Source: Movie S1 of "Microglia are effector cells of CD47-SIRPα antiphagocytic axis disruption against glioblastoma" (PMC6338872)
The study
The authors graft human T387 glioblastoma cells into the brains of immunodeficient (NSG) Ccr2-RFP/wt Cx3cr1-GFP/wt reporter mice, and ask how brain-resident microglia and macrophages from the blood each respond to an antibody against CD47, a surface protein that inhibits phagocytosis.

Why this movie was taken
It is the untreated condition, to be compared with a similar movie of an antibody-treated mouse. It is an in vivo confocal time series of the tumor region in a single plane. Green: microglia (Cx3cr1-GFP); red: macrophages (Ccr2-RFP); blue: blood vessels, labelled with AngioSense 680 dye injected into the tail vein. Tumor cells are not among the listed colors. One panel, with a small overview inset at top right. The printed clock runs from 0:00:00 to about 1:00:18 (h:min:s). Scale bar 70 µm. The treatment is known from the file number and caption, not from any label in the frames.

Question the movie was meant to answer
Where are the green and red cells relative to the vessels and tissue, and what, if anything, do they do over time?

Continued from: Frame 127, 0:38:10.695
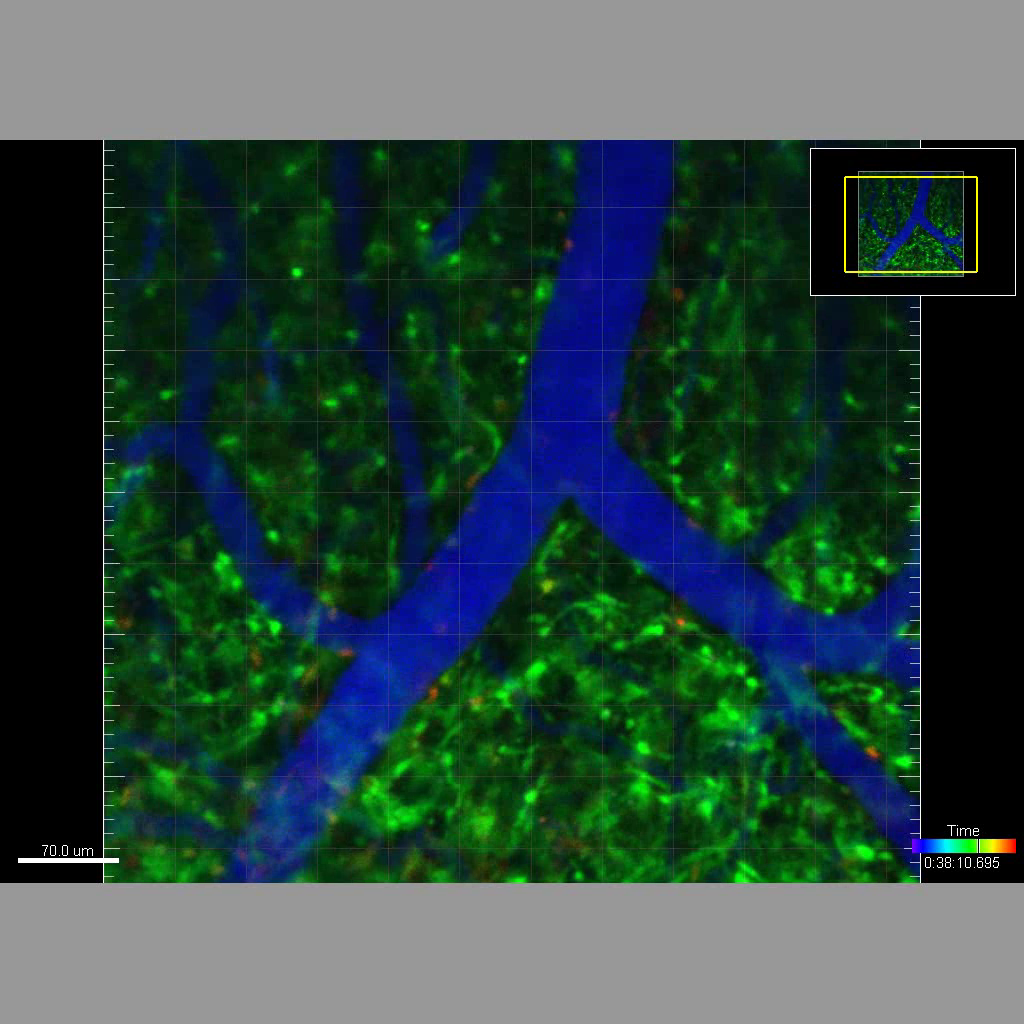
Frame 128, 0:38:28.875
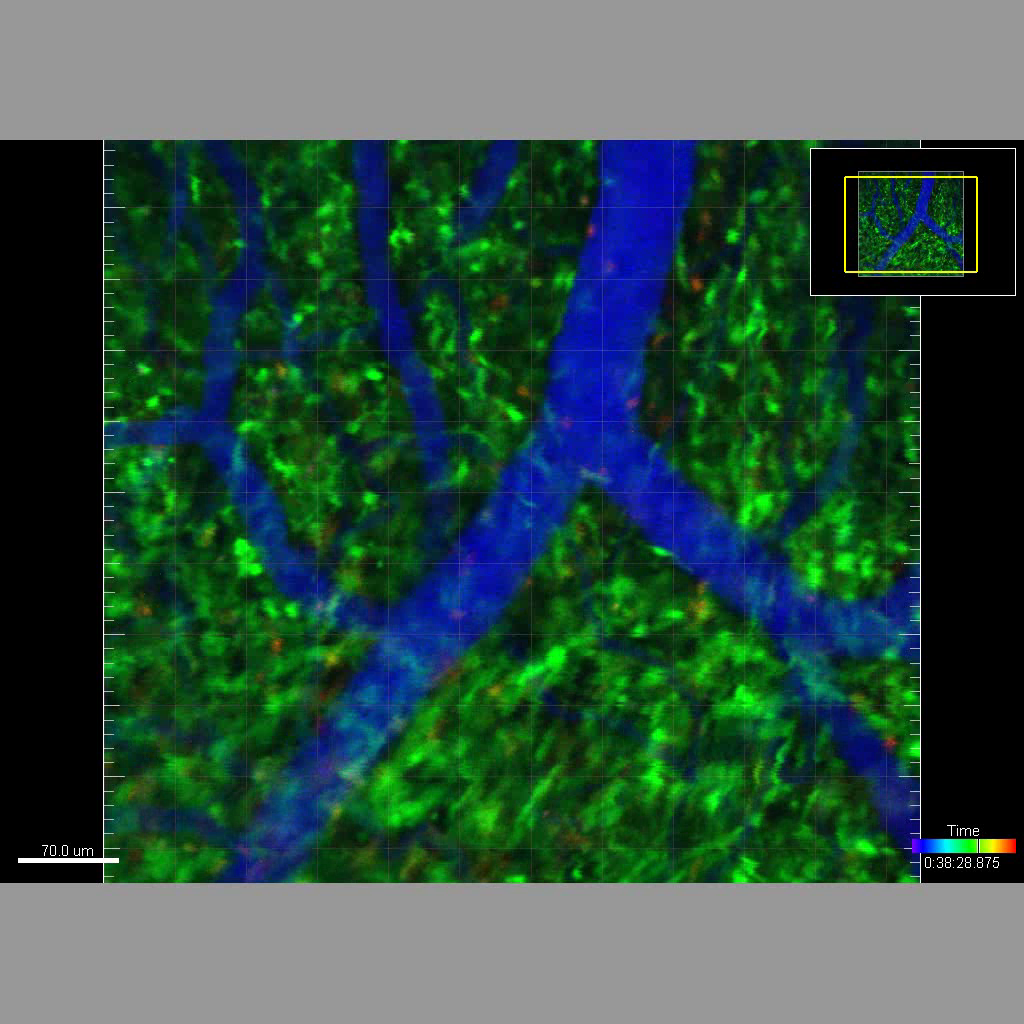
The Ccr2-RFP and Cx3cr1-GFP cells probably did very little in these 18 seconds; a different depth of the tumor has come into view. Vessels and cells shift together by about 15 µm, and microglia sharpen or vanish all at once, too fast for migration or process growth. The mixed-signal cell below the fork is lost this way, so nothing suggests it left or died.

After allowing for the shift, RFP cells at the trunk's margins and beside the right side branch hold their places, as adherent or resident cells should. The newly exposed tissue holds more RFP cells away from large vessels, probably macrophages that entered earlier, so my "few" was partly a single-plane undercount. Thin GFP-positive strands now overlie the vessel near the fork; they may be processes of microglia or perivascular macrophages touching its surface, or crawling GFP-positive monocytes. The parallel streaks among microglia below the fork are probably motion during scanning, not alignment.

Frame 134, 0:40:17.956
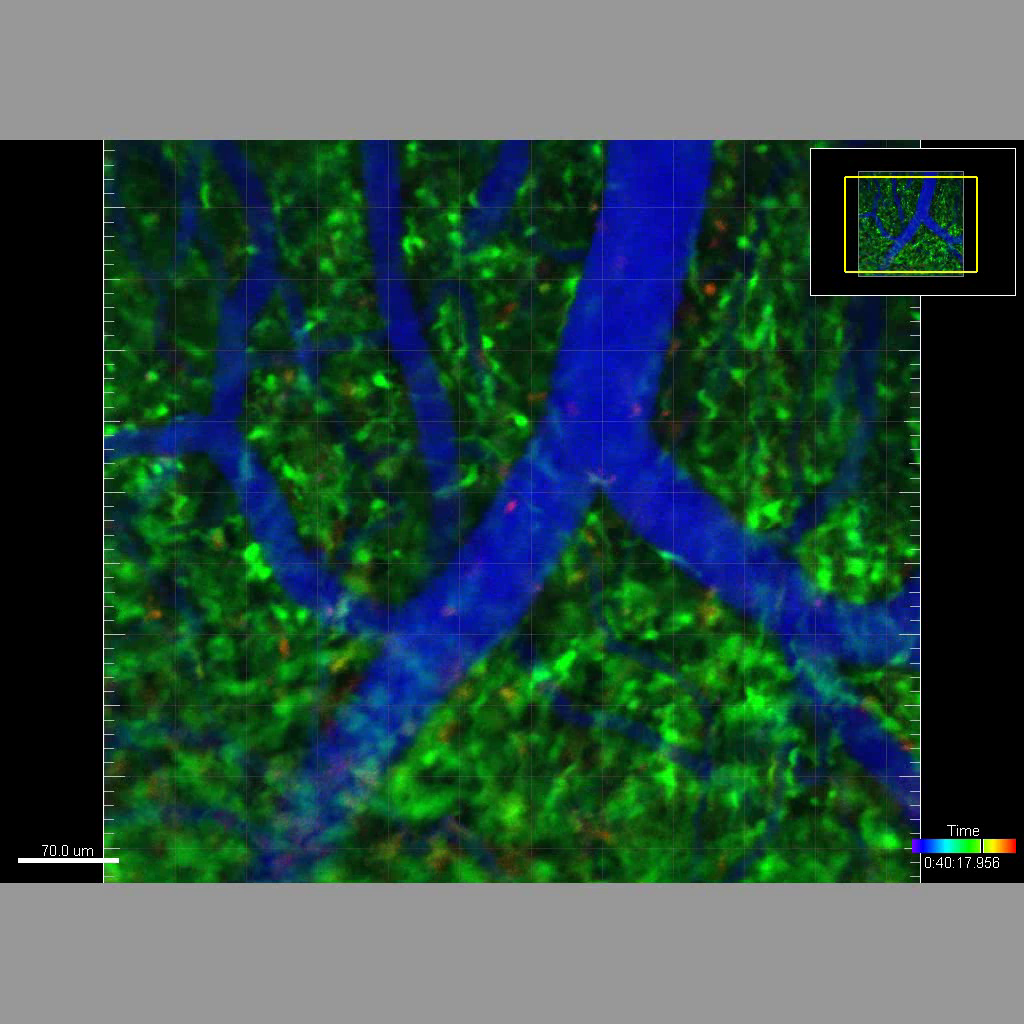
One more Ccr2-RFP cell has probably just been caught from the blood. It appears brightly in the left limb near the fork within a single 18-second step, then keeps its place against flow and creeps about 5 µm forkward over the next 55 seconds. Sudden arrival followed by slow travel fits integrin arrest turning into crawling. Entry from another depth remains possible, since the focus is still settling.

After allowing for uneven drift, a faint RFP cell at the base of the trunk climbs roughly 10 µm, another in the left limb moves about as far across the vessel, and one at the trunk's right edge stays put.

The GFP-positive strands along the right limb's margin and at the fork's crotch move only with the wall, favouring perivascular cells or microglial processes over crawling monocytes. Below the fork, microglia regain rounded and branched outlines, confirming that the streaks were motion. They show no clear migration.

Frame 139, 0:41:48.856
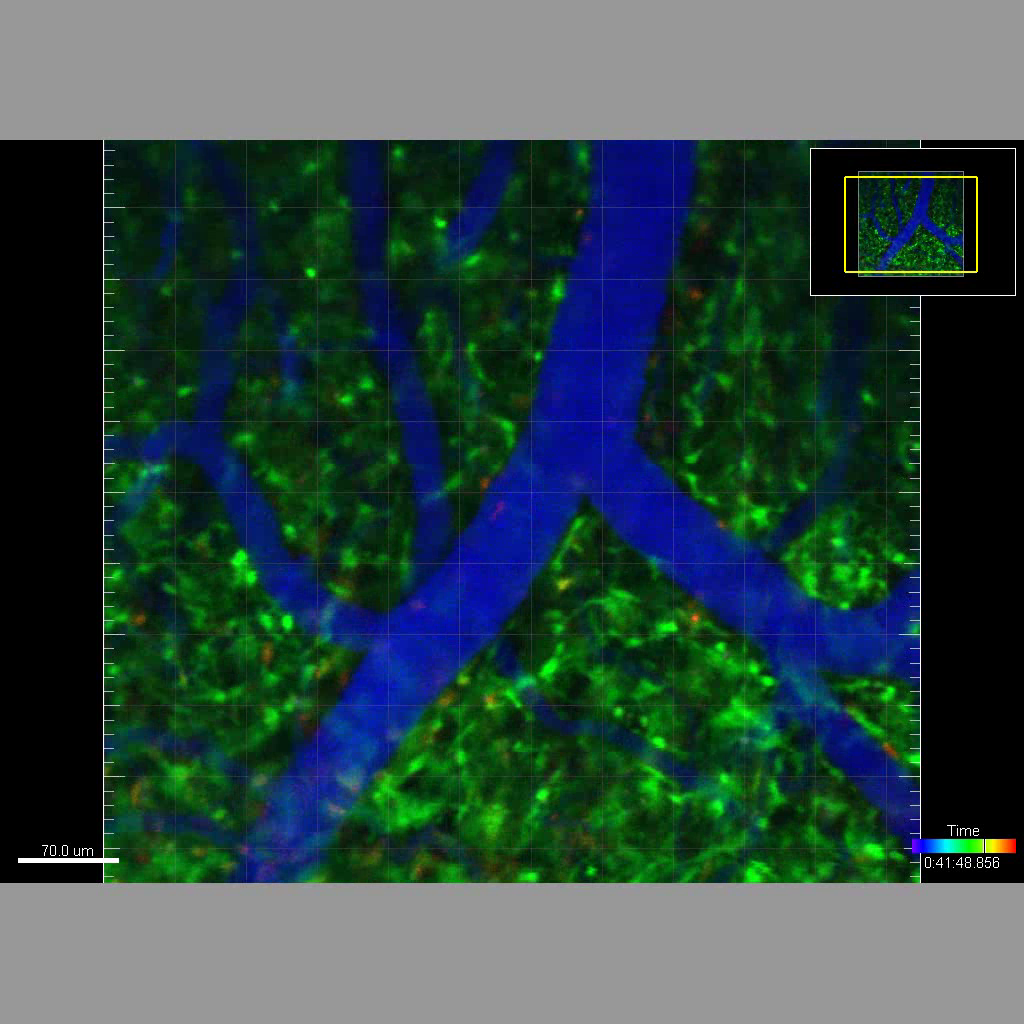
The newly caught Ccr2-RFP cell near the fork now seems to be spreading on the endothelium. Over the first 36-55 seconds it changes from compact to elongated along the vessel, then nearly holds its place relative to the wall. Polarization after integrin arrest would look like this, although a new optical slice through the cell could add to it. Lower in the left limb, the other RFP cell continues about 10 µm toward the side-vessel wall, roughly 7 µm/min.

The plane then returns toward its earlier depth. The GFP-positive strands and mixed-signal star over the fork fade, which places them on the vessel's surface, probably perivascular. A mixed-signal cell and an elongated GFP cell reappear below the fork, supporting my view that the earlier loss was optical. RFP cells sharpening outside both limbs likewise do not show extravasation. GFP-positive microglia change with depth, without resolvable migration or gathering at the vessels.

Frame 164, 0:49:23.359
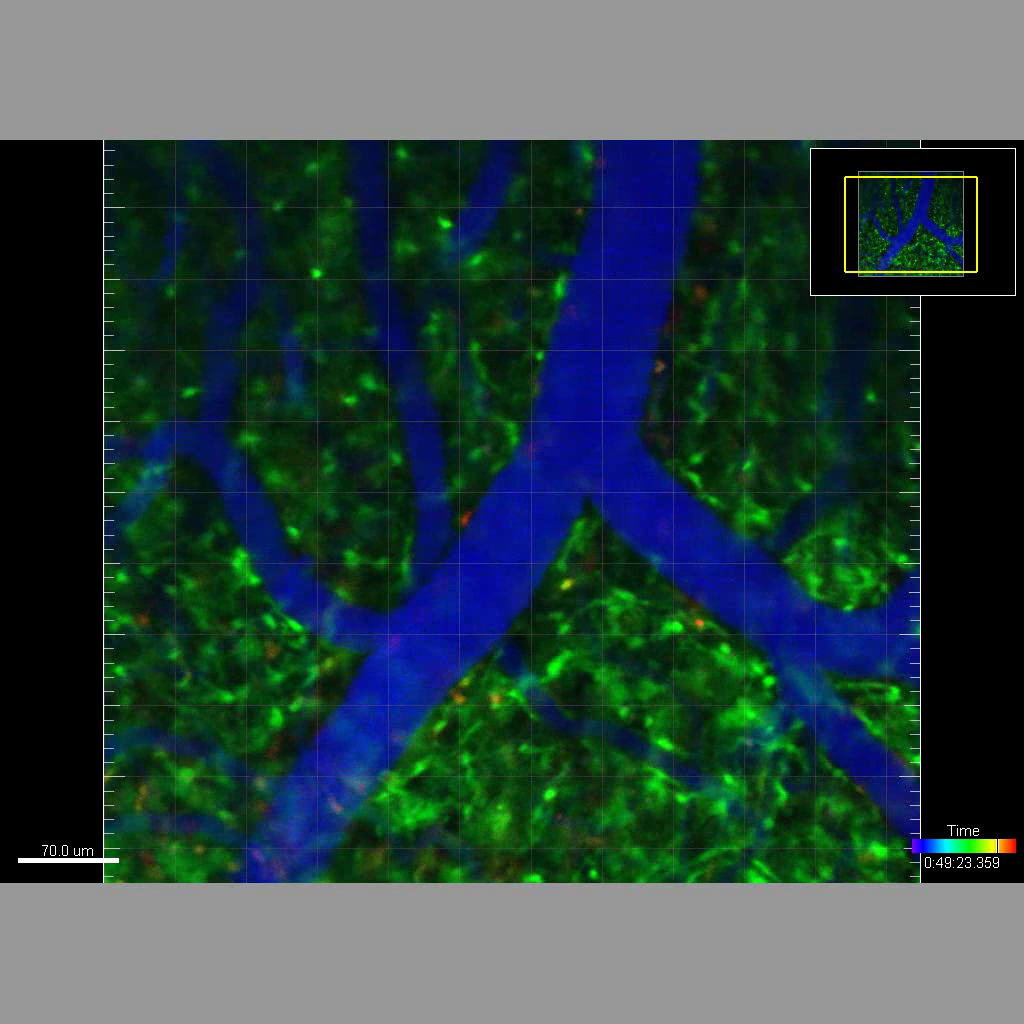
The recently arrested Ccr2-RFP cell has gone from spreading to crawling. After subtracting a small drift, it covers roughly 45 µm along the left limb into the fork, about 6 µm/min. This is the expected sequence of integrin arrest, polarization and locomotion, although the cell dims partway through. In the right limb, the RFP cell at the trunk-side wall crawls about 30 µm along it toward the fork, then turns inward and dims as it crosses the vessel, probably because it passes out of focus around the circumference. The lower left-limb cell reaches the corner by the side vessel and fades. An RFP cell seen near that mouth in the last 18 seconds was not there just before, so it is a new arrival or a cell passing in the blood, not clearly a crawler.

The RFP cell at the left limb's outer margin, on the side away from the microglia-dense wedge, travels nearly 30 µm away from the fork, mostly in the last 4 minutes. It had already slid along this edge earlier and then paused, so it moves in bouts. It lies about 4-6 µm beyond the AngioSense edge, farther out than the wall cells seen to return inward, so it is probably a perivascular macrophage, but its crossing was not seen.

GFP-positive microglia and the mixed-signal cell below the fork keep their places. Changes in microglial brightness fit focus, not recruitment.

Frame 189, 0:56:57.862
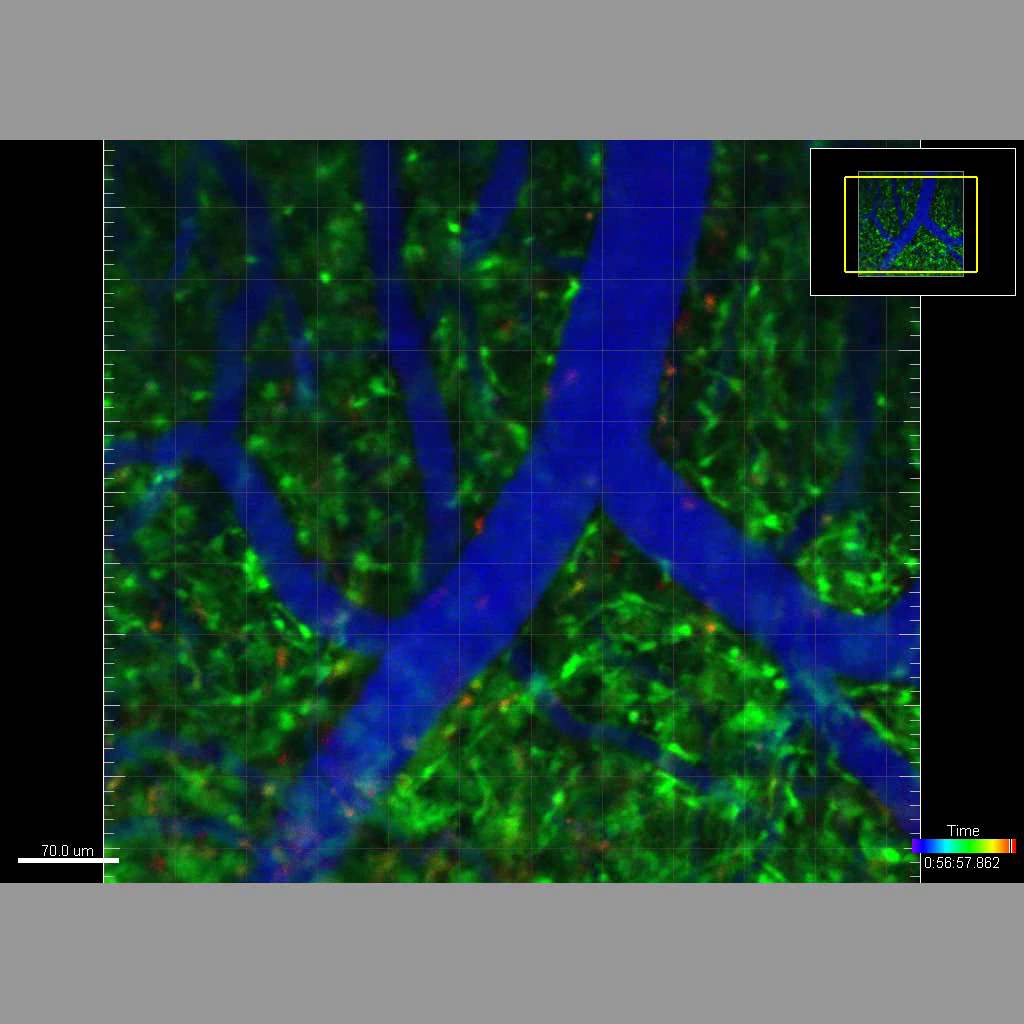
The Ccr2-RFP cells keep crawling on the vessel wall, while those at its outer edge or in the tumor tissue stay put. After subtracting about 8 µm of tissue drift, one or two RFP cells climb the trunk; the likeliest match to the recently arrested cell has covered about 55 µm from the fork (about 7 µm/min). The RFP signal at the side-vessel mouth is gone within 18 seconds, as expected of a cell carried on by flow. A separate, faint RFP cell settles at the trunk-side corner above that mouth within about 2 minutes and then hardly moves.

Another RFP cell appears at the left limb's tumor-facing wall about 2 minutes in, then turns inward across the vessel at roughly 5-7 µm/min. The right-limb cell goes toward its tumor-facing wall for about 3 minutes, then reverses before reaching it and crawls back some 35 µm toward the trunk side. Both, like the earlier cells that turned back, end their approach to the tumor side without visibly exiting, perhaps because they meet no sufficient exit signal.

The RFP cell at the left limb's outer margin nearly halts after its 30 µm run, so perivascular movement here is intermittent. RFP-bearing cells beside the trunk and below the fork only drift. GFP-positive microglia still hold their territories, with no gathering around these cells.

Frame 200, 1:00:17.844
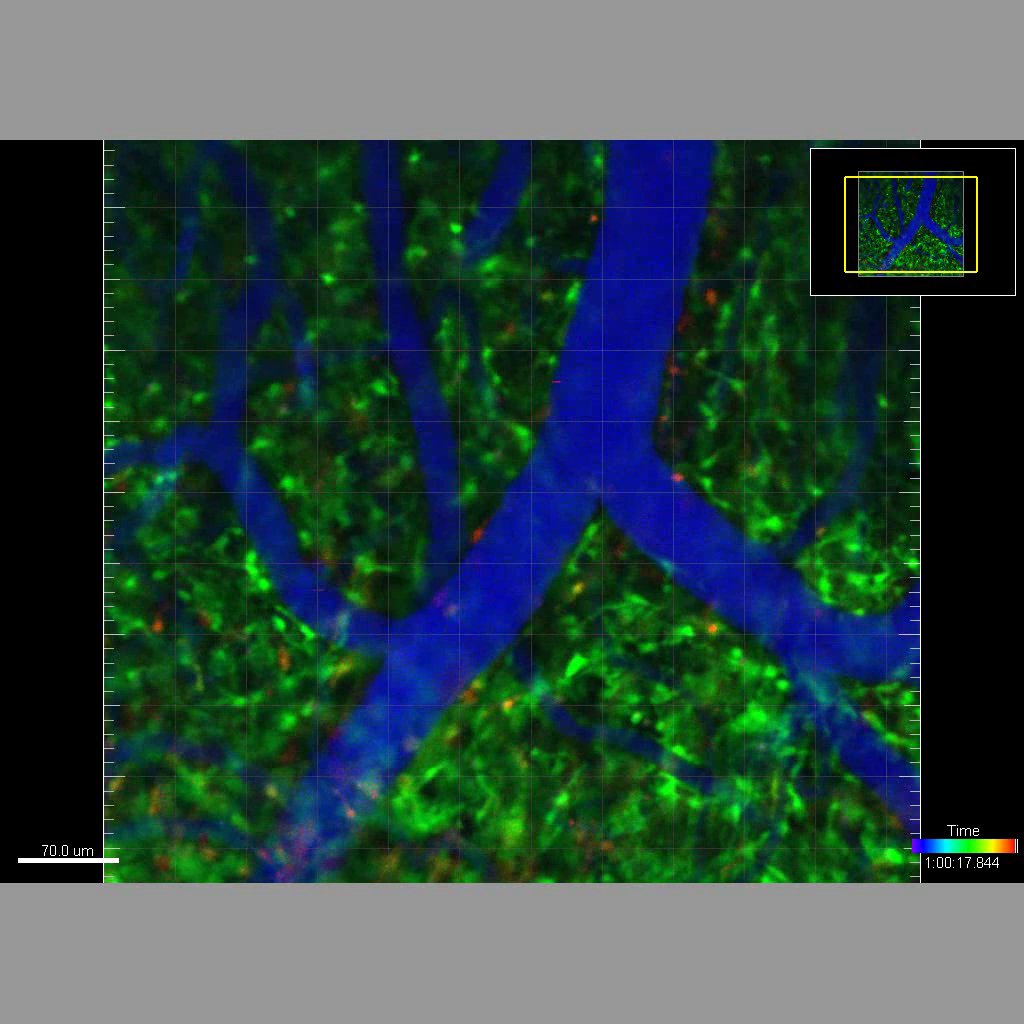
Ccr2-RFP cells are still crawling on the endothelium as the hour ends. After subtracting about 2 µm of drift, the cell in the right limb crawls roughly 20 µm to the trunk-side wall near the fork (6-7 µm/min), away from the microglia-dense wedge, completing its return. The cell that had turned inward from the left limb's tumor-facing wall continues across the vessel for about 24 µm and nearly meets a neighbor that scarcely moves. Chance or shared adhesion could explain the meeting. The RFP cell in the trunk climbs another 20 µm or so at nearly 7 µm/min, then vanishes in the last 18 seconds while cells at the walls stay in view, so it may have detached into the blood, although a small focus change could also hide it.

The cell at the left limb's outer margin creeps only about 5 µm, and other RFP cells in the tumor tissue hold still. GFP-positive microglia keep their territories.

With CD47 unblocked, this plane shows mobile RFP cells at vessels and anchored microglia. No complete extravasation or microglial recruitment was resolved, and engulfment remains unjudgeable because tumor cells are unlabelled.

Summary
In this untreated glioblastoma, microglia hold the tissue while blood-derived cells travel along the vessels. GFP-positive microglia, some compact and some branched, fill the parenchyma and keep their territories for the hour. Their apparent movement is mostly tissue drift, about 45 µm in total. Many Ccr2-RFP cells at vessels crawl at about 6 µm/min (range roughly 2-10), much slower than blood flow would carry loose cells, so they are probably monocytes adhering to endothelium. They take opposing routes from the first minutes, run mainly toward the trunk by 0:25:08, then cross the vessels by 0:32:43. Several reach or approach the tumor-facing walls and turn back: cells in both limbs by 0:38:10, and others by 0:56:57. One right-limb cell crosses to the trunk-side wall, sets out again and returns there by 1:00:17. A depth change at 0:38:28 reveals RFP cells already in the tissue. At about 0:39 a cell appears suddenly near the fork, elongates, and crawls by 0:49:23, consistent with arrest from blood. A probably perivascular RFP cell slides in bouts along the outer margin from the fork down the left limb, its last run of nearly 30 µm ending about 0:49.

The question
The movie answers this partly. Microglia lie throughout the parenchyma, densest below the fork and beside the right side branch, and show no clear migration or gathering at vessels (0:00:00, 0:38:10, 1:00:17). Ccr2-RFP cells lie on or beside vessels, with others in the tissue. Those at vessels often crawl throughout the hour, while most in the tissue stay put. A single drifting plane cannot reliably separate lumen from outer wall, fine microglial process motion was not resolved, and no complete extravasation was seen. Unlabelled tumor cells leave engulfment unjudged, and this movie alone cannot show an effect of CD47 blockade. In the authors' companion movie of a treated mouse, RFP cells line the vessels far more densely, but different animals and vessels are being compared, so the antibody's effect cannot be isolated from this pair.

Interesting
1. Ccr2-RFP cells crawl in opposing directions within one vessel, circle between its walls, and turn back at the tumor-facing side. They may be sampling endothelium for exit cues. I am fairly sure of the movement, unsure of its purpose; non-classical monocytes elsewhere also patrol with or against flow, at about 9-36 µm/min depending on the vessel (PMC5742122), without needing to exit. Blocking LFA-1, Mac-1 or CCR2 during three-dimensional imaging with measured blood flow would test this.

2. One RFP cell moves in bouts along the left limb's outer margin, probably from about 0:12 and clearly between 0:25 and 0:33 and again to 0:49, then nearly stops. Macrophages may use a perivascular route before entering tumor. Confidence in the motion is good, in its location moderate: it sits 4-6 µm beyond the AngioSense edge, farther out than the cells that returned inward. Labelling endothelium and basement membrane, with z-stacks, would place it.

3. Microglia look denser and brighter below the fork than beside the trunk. This could mark the tumor edge or local activation, but uneven depth could also produce it. I am moderately sure of the pattern, unsure of its cause. Fluorescent tumor cells and z-stacks, followed by Iba1, P2RY12 and CD68 staining, would distinguish these.

